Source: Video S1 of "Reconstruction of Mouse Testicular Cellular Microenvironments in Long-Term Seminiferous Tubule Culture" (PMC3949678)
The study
The authors cut mouse seminiferous tubules into fragments about 1 mm long, let them attach to culture wells in DMEM/F12 with 15% fetal calf serum at 37°C, and follow the cells for weeks without sorting or purifying them. They ask which testicular cell types are kept and how the cells behave.

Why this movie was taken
It is the basic long-term description of the culture. A chosen area was photographed again and again, one picture every 1–4 days; the printed clock runs from day 2 to day 56. It is a single panel of transmitted light images (the paper monitored cultures by phase contrast), with no fluorescent marker, so cell types cannot be told apart by colour. No treatment is mentioned. Cultures in the paper are from adult mice unless stated otherwise; the strain is not given for this movie. No scale bar is visible in the first or last frame. The file has many more frames than photographs, and framing and lighting differ between the first and last frames.

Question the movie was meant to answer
How do the plated tubule fragments and the cells around them change in arrangement and density over eight weeks, and when?

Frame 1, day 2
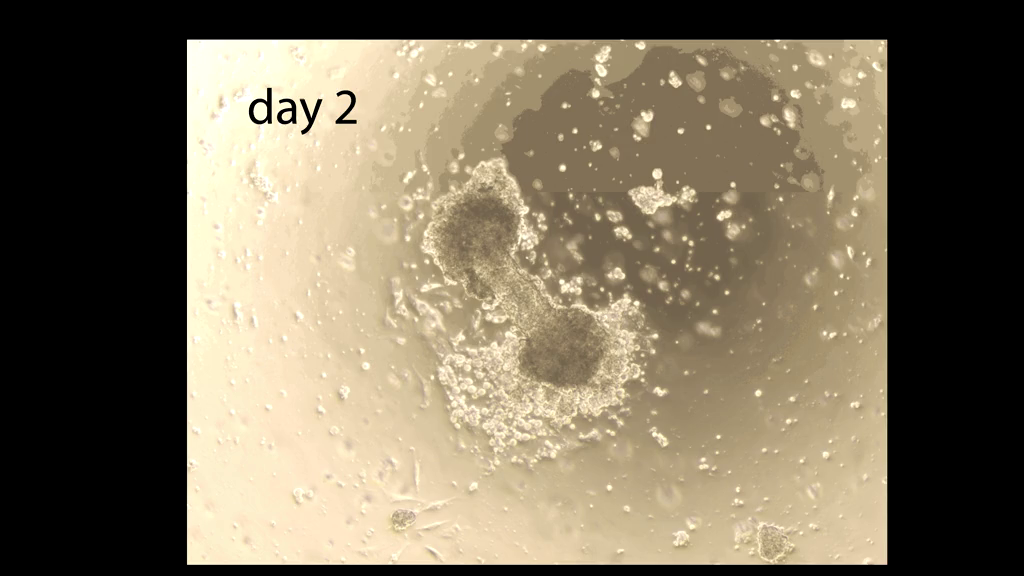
A seminiferous tubule is a sperm-producing tube. Sertoli cells span its wall and nurse the germ cells, which divide and mature from the basement membrane toward the lumen, while contractile peritubular myoid cells wrap the outside and Leydig cells, macrophages and vessels lie between tubules. Cutting it into fragments opens the tube and removes its blood supply and most of its hormonal support. The experiment asks which cells persist, migrate or divide over eight weeks in serum, and what structures they form.

At day 2 the fragment is still compact tissue: two lobes, too thick to pass much light, joined by a thinner neck. The lobes may be the cut ends, rounded up as the wall contracts and cells bulge out, though two fragments sticking together would look similar. Many round, loosely held cells lie around one lobe and are scattered across the well; they are probably germ cells that have lost Sertoli contact, some likely dying. Outgrowth has only begun: a few flattened, spindle-shaped cells grip the plastic beside the neck and around a small clump nearby. Their shape suits peritubular myoid cells or fibroblasts, but without markers Sertoli cells cannot be excluded. Most of the floor still has no spread cells, leaving ample room for migration and division.

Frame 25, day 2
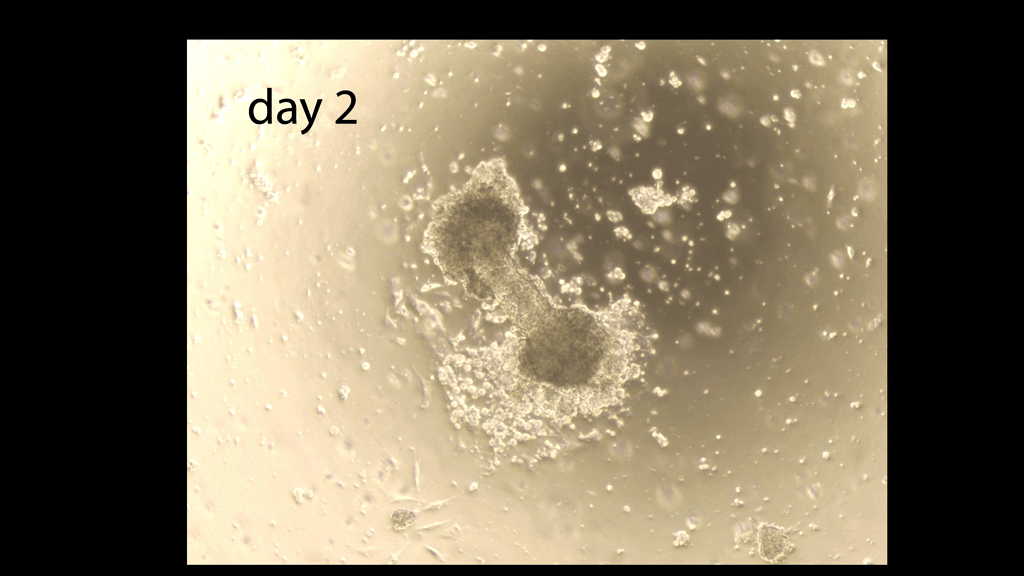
The culture has not moved on. The clock still reads day 2, and every cell, including the loose round ones that would drift in live medium, sits exactly where it was, so this is the same photograph held on screen. It says nothing about whether the cells are quiescent; the darker patch that smooths out beside the fragment is video compression, not cells leaving.

The clearer image does slightly support the earlier reading of the loose cells. Several are blurred while the fragment edge and the spindle cells are sharp, so they probably lie above the floor, unattached or only weakly held. That suits germ cells, which normally depend on Sertoli junctions rather than gripping a substrate themselves, although dying cells of any type would also round up and lift off. The attached spindle cells are the ones placed to colonise the plastic.

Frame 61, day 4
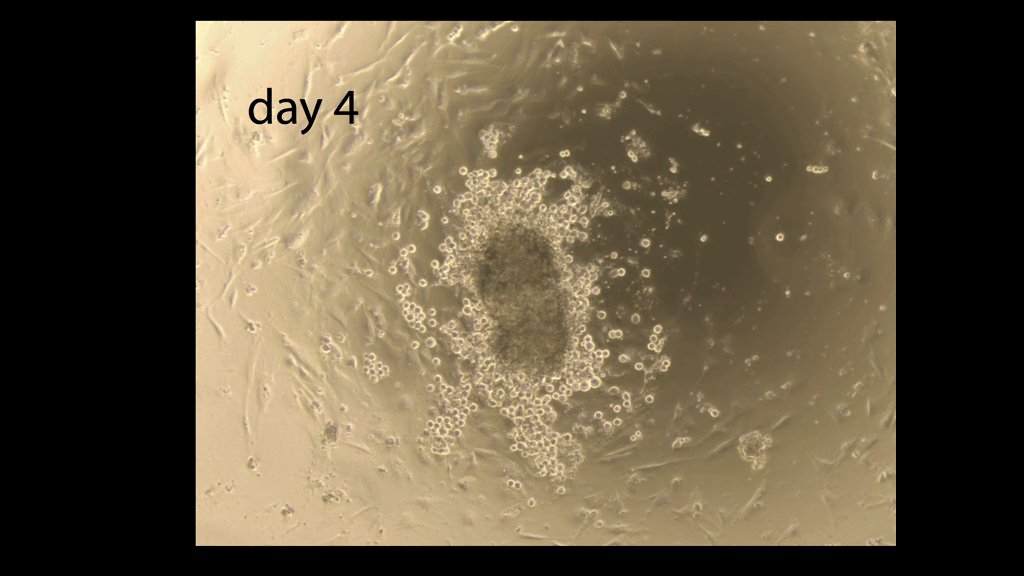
Attached somatic cells are colonising the plastic while the fragment pulls itself together. By day 3, elongated cells form a sheet on one side of the fragment with bare floor beyond it. By day 4 they extend past that edge to the limit of the field and also lie on other sides, though more sparsely. Crawling probably drives much of this spread, with serum-stimulated division adding cells; daily pictures cannot separate the two, and some cells may come from neighbouring fragments.

The two lobes draw closer by day 3 and form one short oval by day 4, as the neck shortens and thickens. Actomyosin contraction and cell–cell adhesion probably round up the tissue; myoid cells may contribute.

Round cells now surround both ends, including the once nearly bare lobe, suggesting that the fragment is still releasing them. Many are in focus and clustered, perhaps resting on spread somatic cells. Fewer remain in the open well, through settling, lysis or medium change.

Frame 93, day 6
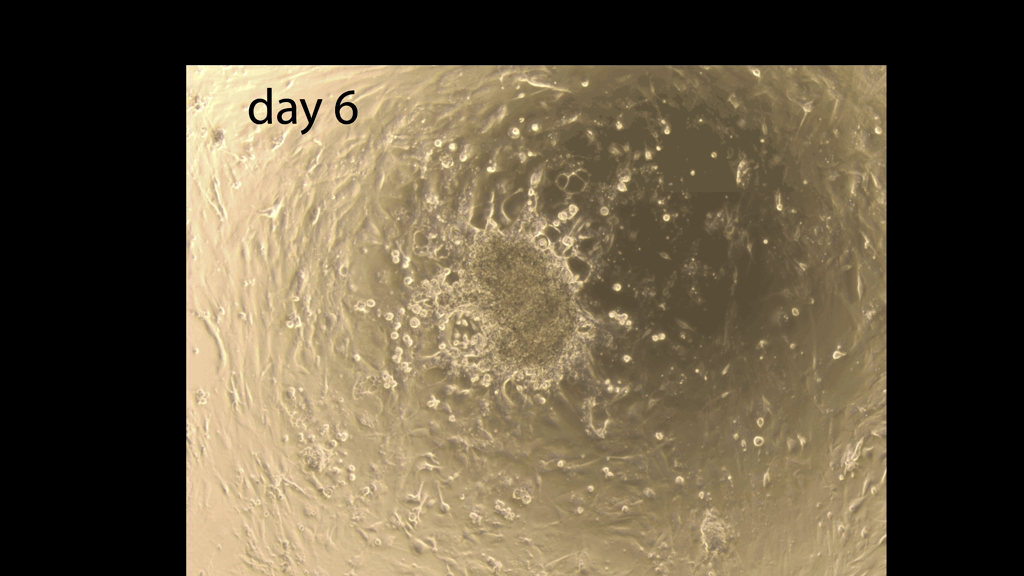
The culture has shifted from shedding round cells to being dominated by attached somatic cells. The crowded collar of round cells around the fragment at day 4 has mostly gone by day 6, leaving scattered singles and small groups. Weak attachment fits this loss: if they are germ cells, they probably died, were washed off at a medium change or were engulfed. Sertoli cells are known to clear dying germ cells, but two days between pictures hides the route.

The fragment now grips its surroundings. It is broader and less opaque, perhaps from flattening and germ-cell loss, though lighting also changed. Cell strands reach from its margin, separated by rounded spaces that could be gaps under tension or fluid-filled vacuoles.

Elongated cells have filled most of the bare floor and lie in arcs around the fragment. Division and migration probably both contribute; crowding or the fragment's pull could align them. Their shape still suits myoid cells or fibroblasts.

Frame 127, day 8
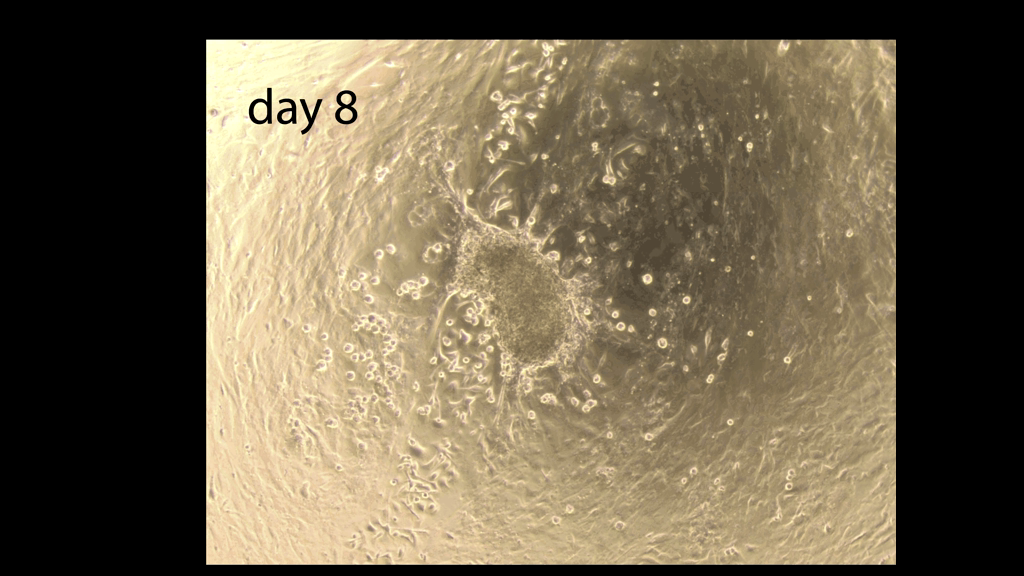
The fragment and the somatic sheet are now mechanically coupled, and the fragment is being reshaped by tension. At day 6 its margin was a broad fringe of strands and rounded spaces. By day 7 most of the spaces have gone and strands gather into tapered cords, and by day 8 the body is narrower, drawn toward a taut cord at one end. This favours gaps under tension over lasting vacuoles. Actomyosin in myoid-like cells probably supplies the pull, while the sheet, now nearly continuous and aligned in arcs, resists it.

Round cells have increased again, so the day 6 decline was not final. They crowd one flank by day 7 and lie in looser groups farther out by day 8. Renewed release from the contracting fragment is likely, but division or rounding of attached cells could contribute. Other compact cells, in bands beyond the fragment, have angular or elongated outlines, suggesting that they are attached; macrophages or Leydig cells are possible, but unproven without markers.

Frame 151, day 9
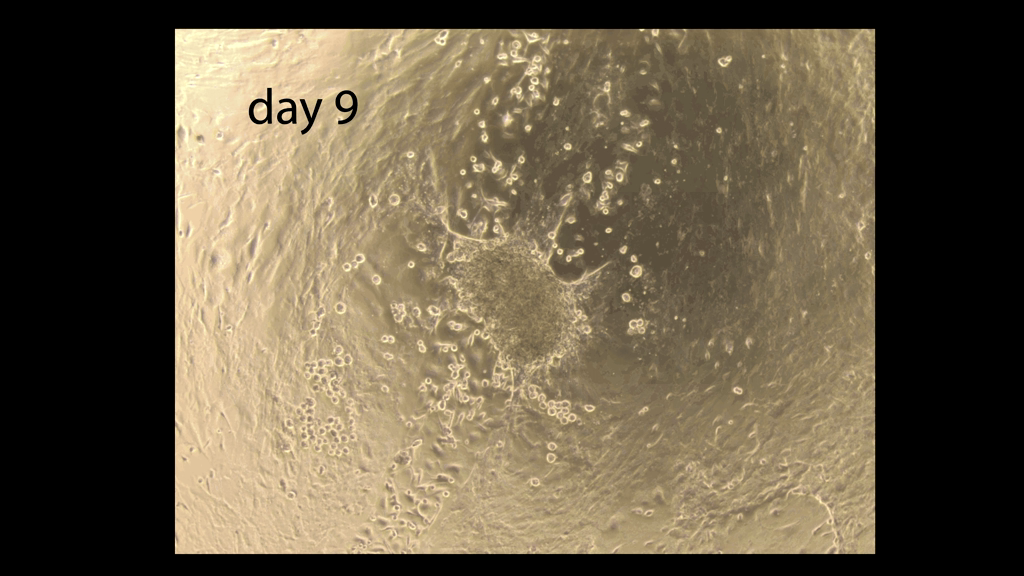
The fragment is now held at several points by tension. At day 8 it was drawn mainly toward one cord. By day 9 its body is shorter and more angular, and smooth inward-curving edges span its anchors on two sides. A contractile margin takes this shape when it is pulled taut between fixed points, so the new edge on the second side supports the earlier reading of mechanical coupling. Myoid-like actomyosin remains the probable source. A ridge has also appeared in the sheet well away from the fragment, perhaps a fold or a free edge as the sheet tightens.

The round cells have been rearranged more than clearly multiplied. Looser groups on one flank have given way to a tight patch of similar-sized cells farther out, while others line up in bands leading away from the fragment. Dozens of cells gathering within a day suggests that existing cells settled or stuck together, rather than a colony growing from one founder. Germ cells remain plausible, but unproven.

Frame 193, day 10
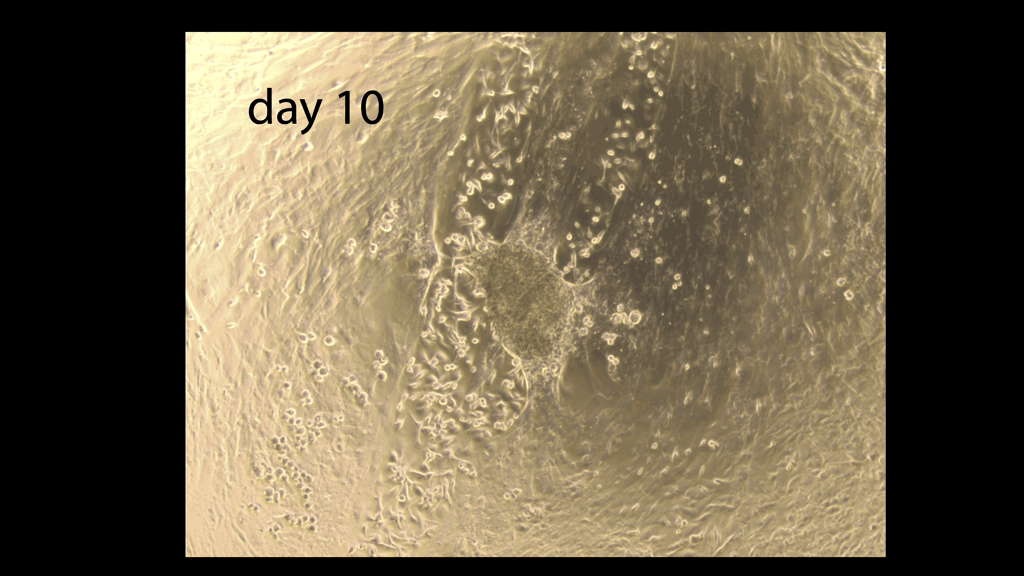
The somatic sheet is separating into tensed tracts, with cell-populated gaps between them. Smooth, sharp edges now border the lanes running from the fragment, where at day 9 the bands had looser limits. Tracts attach to the fragment at opposite ends, and new inward-curving margins flank the one opposite the earlier anchors. The fragment itself is smaller and more evenly oval. Contractile myoid-like cells probably pull the sheet into these tracts, though weak adhesion to the floor could also let it retract.

Inside the lanes, many cells are now angular or branched, especially beside the fragment, so this population is at least partly attached and not simply shed germ cells. Round cells may have spread there, or retraction may have exposed cells beneath; macrophages or Leydig cells remain possible.

The tight patch of round cells has loosened, so its cells were not firmly bound together. The distant ridge is gone and cells cover the smooth area beside it, favouring a temporary free edge over a lasting fold.

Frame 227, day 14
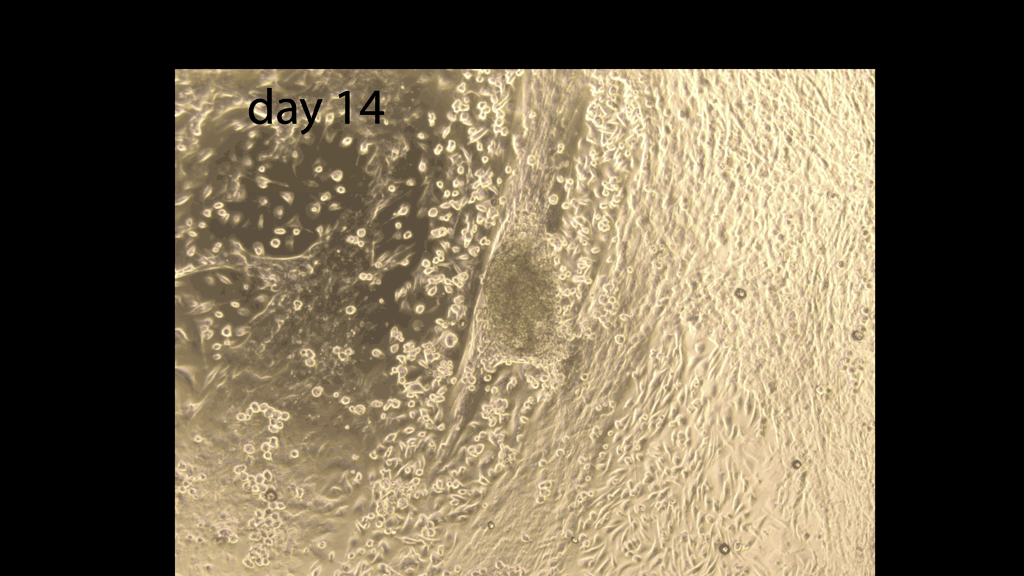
The somatic sheet is tearing open on one side while breaking and healing on the other. By day 11 small rounded holes with smooth rims have opened in sheet that was continuous at day 10, and by day 14 that side has a broad gap crossed by taut, curved strands, as expected if contraction outpaces adhesion. On the other side, the sheet below the fragment's level also opens by day 11, with scalloped edges and many separate cells between them. By day 14 elongated cells there are largely continuous and aligned, probably through migration or division. The lighting has switched sides, so darkness alone does not mark cell loss.

Even the small day 11 holes contain separate spindle-shaped or angular cells, which favours cells exposed beneath the sheet or moving in quickly. The lanes above the fragment are already fuller by day 11 and fuller still by day 14, when visible compact cells number about twice those at day 10, in lanes about 30% larger. Division is plausible, but migration, exposure or release is not excluded. Macrophages or Leydig cells remain candidates. The loosened patch of round cells is crowded again at day 11, so its packing fluctuates.

The fragment, angular at day 11, becomes a narrow oval continuous with one thick tract, suggesting that tension has shifted from several anchors toward one main axis.

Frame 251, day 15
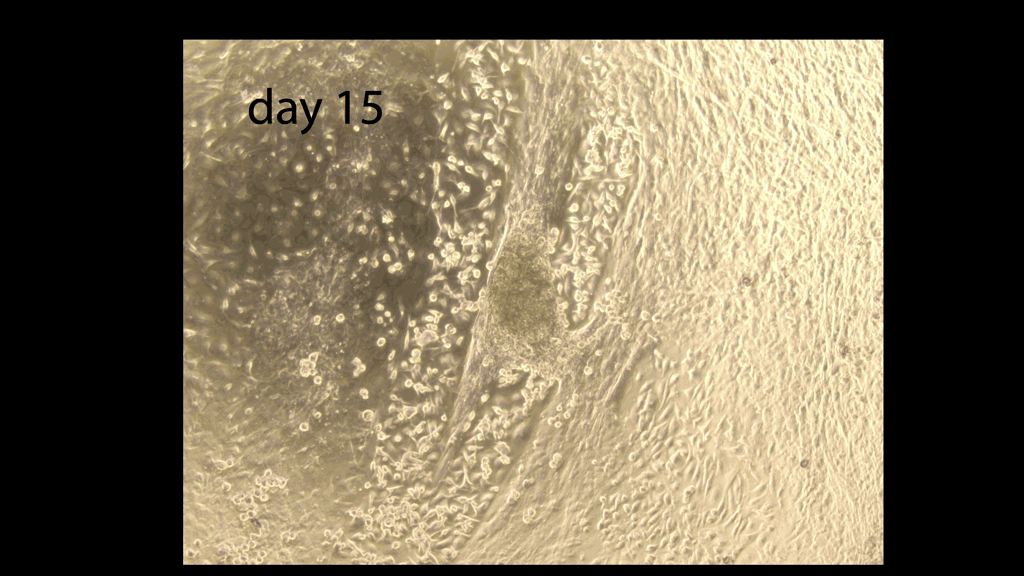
The somatic sheet is being pulled into sharper tracts again, now on both sides of the fragment. The lane on the flank nearer the dense sheet had an indistinct border at day 14. By day 15 it has a smooth edge that curves round to join the fragment's lower corner, and another clear-edged lane opens below. The fragment's lower end has broadened and become angular, so my reading of one main axis was too simple: the thick tract persists, but tension still reaches several anchors. Myoid-like contraction remains the likely source.

Inside the lanes, more of the compact cells are angular or drawn out into short processes, and fewer are round. This favours attached cells spreading or crawling over shed germ cells, without proving identity. Their density has not clearly risen, so this day gives no direct support for division.

The dense sheet opposite stays continuous and aligned. The torn side is blurred, so the apparent loss of its taut strands cannot be read firmly as rupture or closure.

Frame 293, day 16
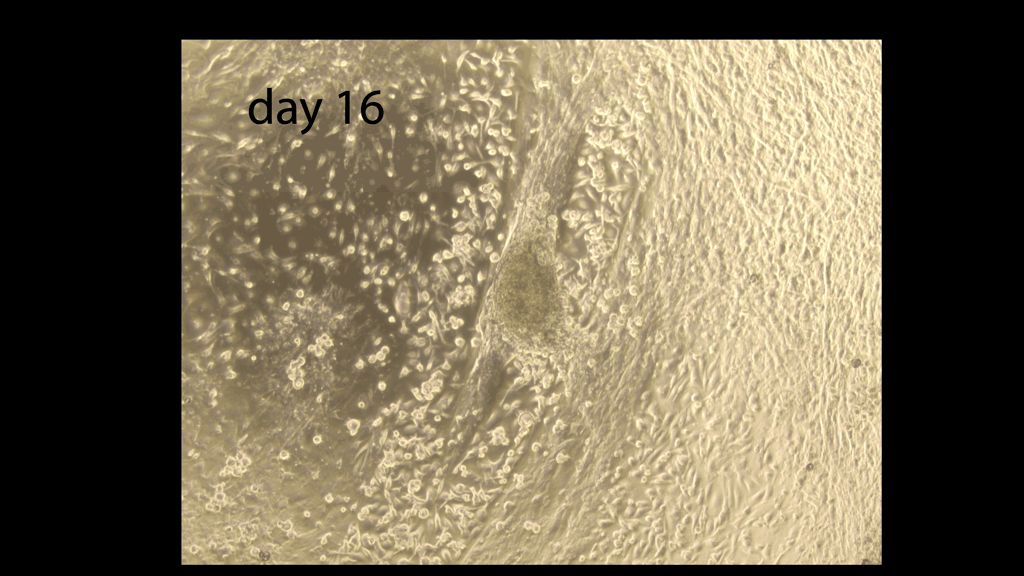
Separate cells are filling the torn side while parts of the sheet's sharp borders soften. The gap held mostly blurred, scattered cells at day 15. By day 16 many are spindle-shaped or tailed, with more between the gap and the fragment's flank. Cells crawling in from the crowded flank would explain this within a day. Better focus could account for some of the apparent gain, and division cannot be counted at this interval.

The granular band crossing the gap has shortened into a compact patch carrying round cells. Retraction of a sheet remnant is likely, though detachment of part of it would look similar.

On the dense-sheet side, the smooth curved edge that closed the lower end of the lane has become indistinct, and compact cells spread across it and around the fragment's lower corner. The lane's long side border is still visible, so the softening is local: tension has probably eased at that corner, or cells have grown over the margin there. The fragment is now teardrop-shaped, tapering into the persistent thick tract, so pull along that axis apparently continues.

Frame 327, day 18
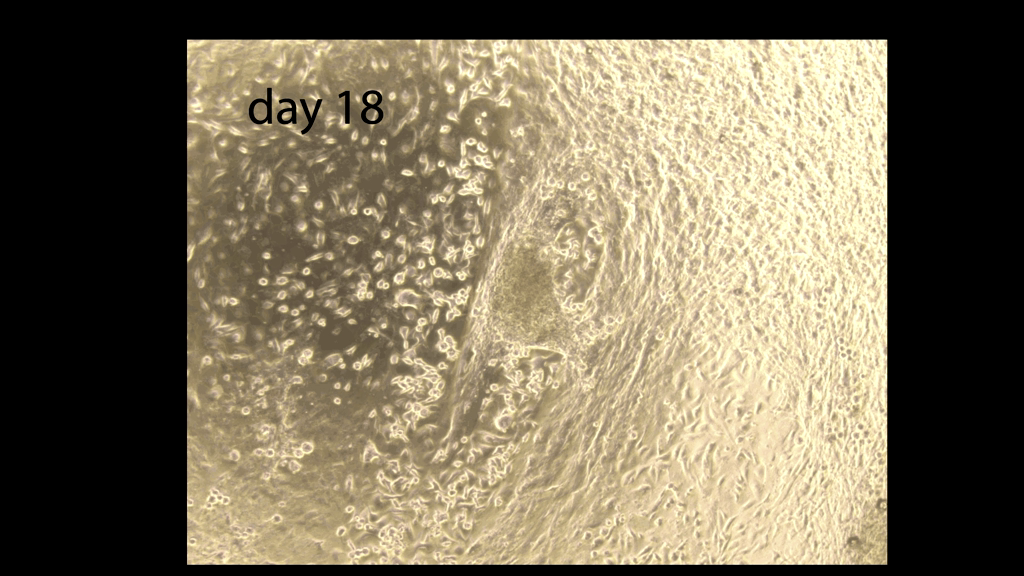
The somatic sheet is closing over the lane on the fragment's dense-sheet side. At day 16 compact cells filled a long strip there. By day 17 its upper part had shortened and a sharp ridge bordered it, and by day 18 only a small oval pocket remains, ringed by elongated cells in arcs. Migration of aligned myoid-like or fibroblast cells probably closes it, with division possibly helping; the compact cells may be covered, displaced or lost. The ridge, and another below the fragment, are gone by day 18, so tension again peaked and eased within a day or so.

The thick tract above the fragment has merged into the sheet, so the main axis I called persistent was not. A straight margin still faces the torn side, and the fragment is irregular again, with a taut lower edge.

The torn side remains a field of separate cells rather than a healed sheet. Its granular patch has largely faded, favouring dispersal or breakdown of a remnant.

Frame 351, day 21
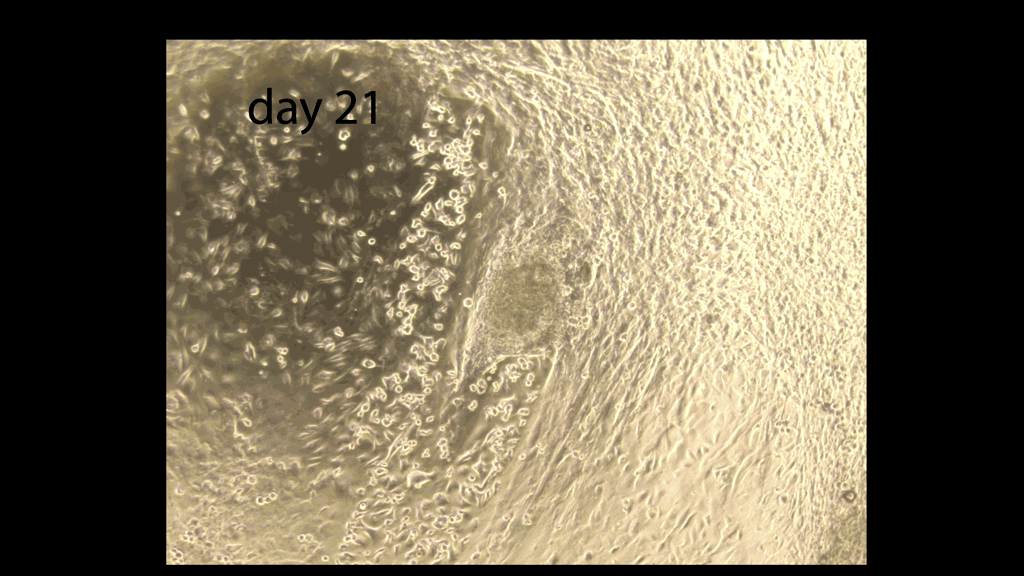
The somatic sheet has finished closing the pocket beside the fragment and is now advancing around the upper end of the torn side. Where compact cells filled an oval pocket at day 18, elongated cells now run up to the fragment, leaving a few round cells at its edge. The sheet also covers the floor above the torn side, where separate cells lay before. Migration remains the likely driver, with division possible; the compact cells may be covered or displaced, and three days between pictures hides which.

Below the fragment, the sheet has regained a sharp, straight border along the lane, beside parallel streaks of elongated cells. This supports recurring tension, probably from myoid-like actomyosin. The fragment is rounder, but its taut lower edge persists.

Compact cells now form a clearer band along the sheet's margin, while the torn centre looks sparser. They may gather there or divide, though blur in the centre weakens any count.

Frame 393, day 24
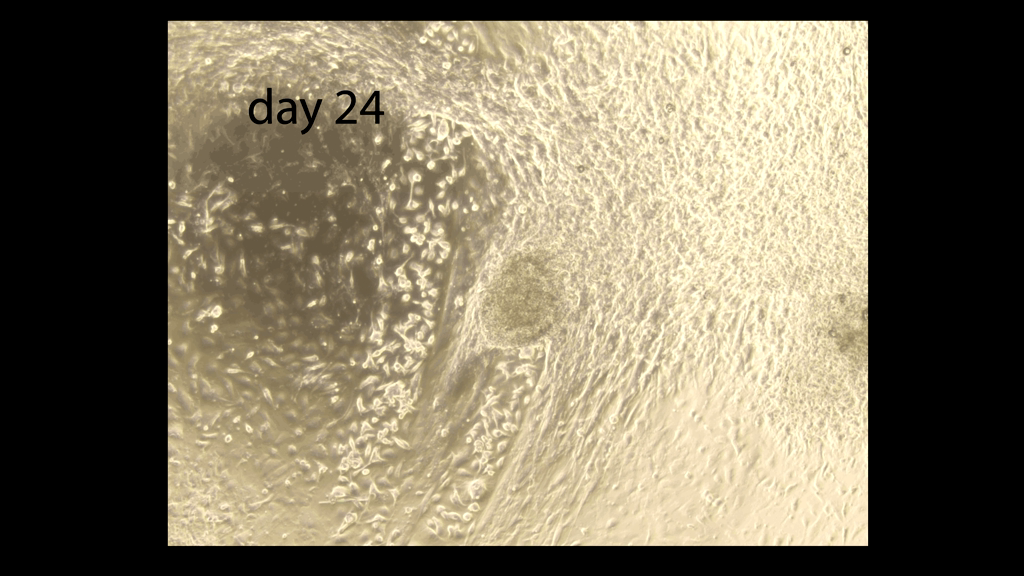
The somatic sheet is still remodelling by advancing in some places and probably contracting in others. Since day 21 it has thickened into an arching band around the upper end of the torn side. A smooth tract has extended from the fragment's lower corner through the compact cells, splitting them into two lanes. Migration and tension along aligned myoid-like cells probably combine here.

Opposite, the floor below the dense sheet is smoother and more sparsely covered. A thick mass now lies at the sheet's far edge, level with the fragment, whereas one lay much lower at day 21. If it is the same mass, the contracting sheet may have dragged it, but three days between pictures leaves this unproven.

The fragment is rounder and more sharply outlined, as expected if cohesion and more even tension compact it. The compact cells along the margin are less crowded and several have long, thin processes, favouring attached, motile cells over net growth. The torn centre looks emptier, but remains blurred.

